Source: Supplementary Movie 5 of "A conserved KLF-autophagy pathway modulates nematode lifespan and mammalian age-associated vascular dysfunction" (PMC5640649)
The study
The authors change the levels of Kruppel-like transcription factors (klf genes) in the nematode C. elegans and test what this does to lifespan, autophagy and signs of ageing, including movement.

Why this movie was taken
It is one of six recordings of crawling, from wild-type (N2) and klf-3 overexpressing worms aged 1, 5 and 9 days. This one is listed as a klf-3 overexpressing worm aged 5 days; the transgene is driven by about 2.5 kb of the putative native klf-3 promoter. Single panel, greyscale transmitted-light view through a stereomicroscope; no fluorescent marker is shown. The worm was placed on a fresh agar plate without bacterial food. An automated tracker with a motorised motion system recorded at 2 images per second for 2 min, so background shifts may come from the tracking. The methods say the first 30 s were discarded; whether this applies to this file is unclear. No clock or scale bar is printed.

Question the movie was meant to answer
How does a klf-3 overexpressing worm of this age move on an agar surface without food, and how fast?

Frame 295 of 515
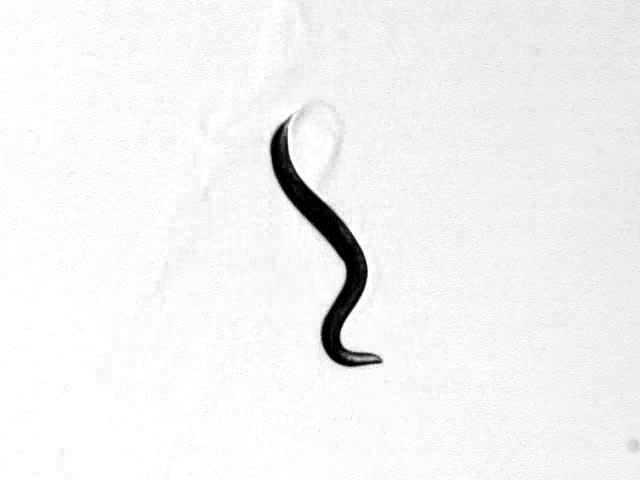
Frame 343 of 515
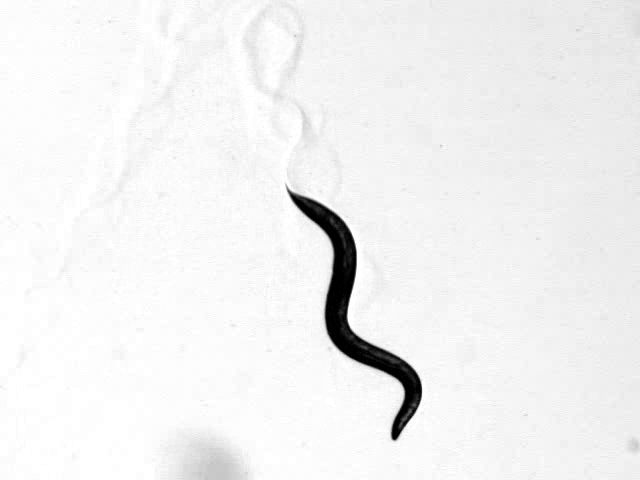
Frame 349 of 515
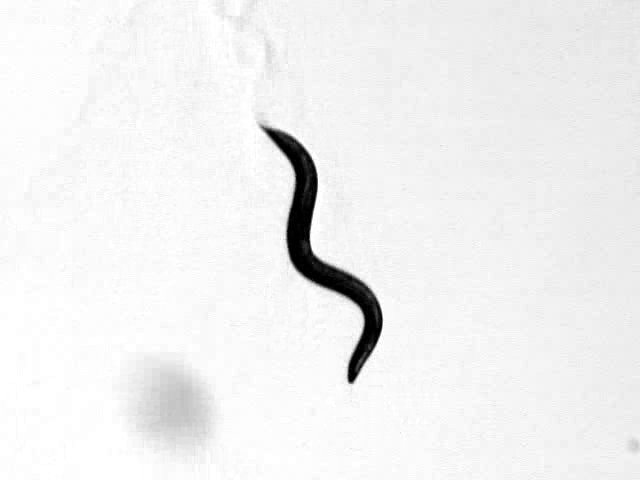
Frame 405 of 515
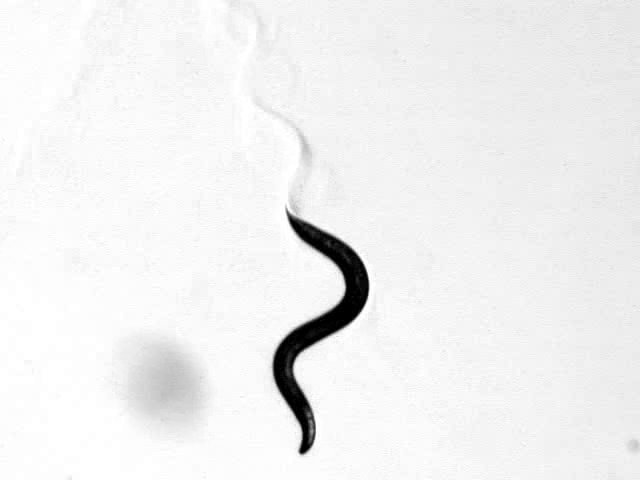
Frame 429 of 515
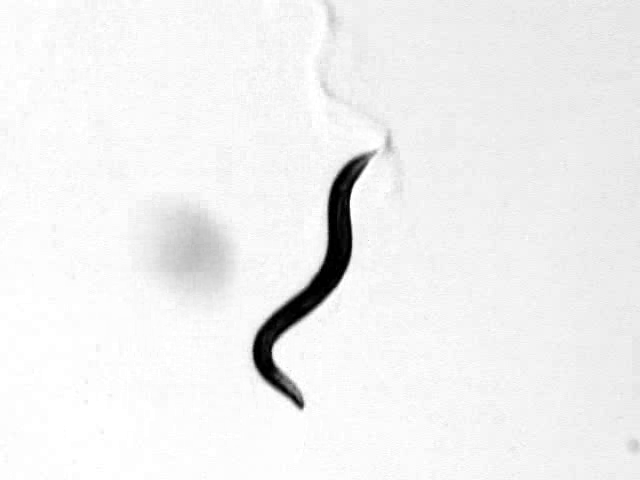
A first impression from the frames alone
The head keeps bending while the trunk holds its posture, and travel resumes when a head bend enters the trunk. Seen: trunk bends and tail position barely change from 353 to about 382, while the nose flicks, straightens and curls into a hook. By 397 that hook has become a body bend and the worm has moved on. Known: head and trunk circuits can oscillate separately, and RIS activation stops worms with posture held but also slows head motor neurons (PMC6736843), so it fits only partly. Inference: coupling from head to trunk may be gated, so small head swings fail to propagate and a large one, or a return of AVB/B-type drive, restarts the wave. The movie cannot separate those two.

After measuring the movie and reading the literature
Worm swings its head while its body pauses
During its one stop, a crawling worm kept swinging its head while its trunk stayed almost in place, and it set off again during a deep head bend; head-only bending of this kind is already known, and one stop cannot show that the bend caused the restart.

What cannot be shown comes first. Whether a deep head bend causes a paused worm to restart needs many pauses; this movie has one, with two hooks on the same side. No neuron was recorded. The restart rule and its mechanism are untested.

The dissociation is seen, in 1 of 1 pauses. The klf-3 overexpressing worm stalls from about frame 347 and restarts near 380. In frames 352-376 its trunk changes shape about four times more slowly than over the whole movie, while its head keeps its usual rate. Swings mostly fade by a fifth of the body length, whereas crawling bends reach the tail. The head seems to cycle faster, but from two cycles only.

Closer measurement changes the story. The trunk was not still: with the first hook the tail slid forward about 6.5 pixels, or 2% of body length, then back about 10 as the head uncurled. Four thresholds and the trunk's own curvature agree, and the same measures catch the restart. The first hook was thus not simply blocked. The restart hook was only slightly deeper, 9.1 against 7.4. It deepened before the tail's lasting advance, as the reader proposed, yet travel resumed before the hook had become a trunk bend. A head pulling the body along its groove, or drive returning to the whole trunk, would both look like this.

The stop began during a tracker stage move, and so did this worm's forward-to-reverse switch. But 13 detected jumps in the N2 day-1 movie brought no halt, and half of the six halts in the klf-3 day-1 movie fell outside the move window. A mechanical trigger is possible, not shown.

Of five other movies, one, N2 day 9, shows one end bending while the trunk is held. If that end is the head, klf-3 overexpression is not required. Two movies had no detected pause and two could not be judged. Slow spells in klf-3 day 1 did not clearly raise head activity.

The source paper plots only mean speed (Fig. 2g). Kaplan and colleagues already describe faster, head-limited bends that increase when the body wave slows, and Gao and colleagues describe head oscillation with a stalled body after interneuron ablation. RIS-induced stops also quieten the head, so they fit less well.

I conclude that this is an ordinary pause with head-restricted bending, about 80% likely. Only the small slide out and back is left as possibly new, from one event.

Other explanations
1. Threshold gate, a large head bend triggers restart (0.07). Needed test: restart probability against hook depth over many pauses; cannot be run with 1 pause and 2 same-side hooks. For: the deeper hook preceded restart. Against: -9.1 versus -7.4, and the smaller hook did move the trunk before the slide was undone, so it was not simply blocked. Returning drive could equally deepen the head bend.
2. Stage movement as trigger of the stop (about 0.4; compatible with the main explanation). Stop began in the 345-350 move and the one forward-to-reverse switch in the 170-175 move. Halts within the move window: 3 of 3 here (one, frame 24, probably a blur artefact), 3 of 6 klf-3 day 1, 0 of 1 klf-3 day 9, none in N2 day 1; window coverage 26, 26, 12 and 19%. Against: N2 day 1 had 13 detected jumps and no halt, and most moves here cause none. No reliable statistic.
3. RIS-type active stop (0.1): posture held, but RIS photoactivation inhibited head movement and here it continued.
4. Head pulling a trunk that slides passively in its groove (about 0.2 as contributor): fits the slide out and back with the first hook; cannot be separated from returning trunk drive by posture alone.
5. Tracking, drift or frame-duplication artefact (below 0.02): checks.

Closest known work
Nearest: PMC7014571 (Kaplan 2020; opened, passages). Same: faster bends that stay in the head while the body wave is slow, off food included. Differs: head-casts nested in ongoing crawling, here the wave is stalled for about 30 frames. Left as new: only the small trunk slide out and back with a head hook, in one event.
PMC5780044 (Gao 2018; opened, passages). Same: head oscillates, body stalled. Differs: after premotor interneuron ablation, with kinked posture.
PMC6736843 (RIS; opened, passages). Same: stop with posture held. Differs: head movement is inhibited.
PMC3604732 (Shingai 2013; opened, passages). Same: head movement departs from body movement, more with age. Differs: measured in forward movement, rest excluded.
PMC8560089 (abstract only): phase response to head muscle inhibition, not pauses.

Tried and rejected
A darker mask lost the pale nose (replaced). Midline-derived trunk speed was noisy near zero. Registration of the trunk region showed under 1 px shift at the first hook, against a slide, but it also showed under 0.5 px at 386 when the tail had moved over 20 px, so it fails its control; a check replaced it with a measure that sees the restart. My first draft gave the retreat as 8 px; the a check value is about 10 px. One run gave no output, one crashed, and one crop cut off the worm; each was redone. Stage-move test: jumps recurring near every 100 frames look like encoding artefacts, so no effect is claimed.

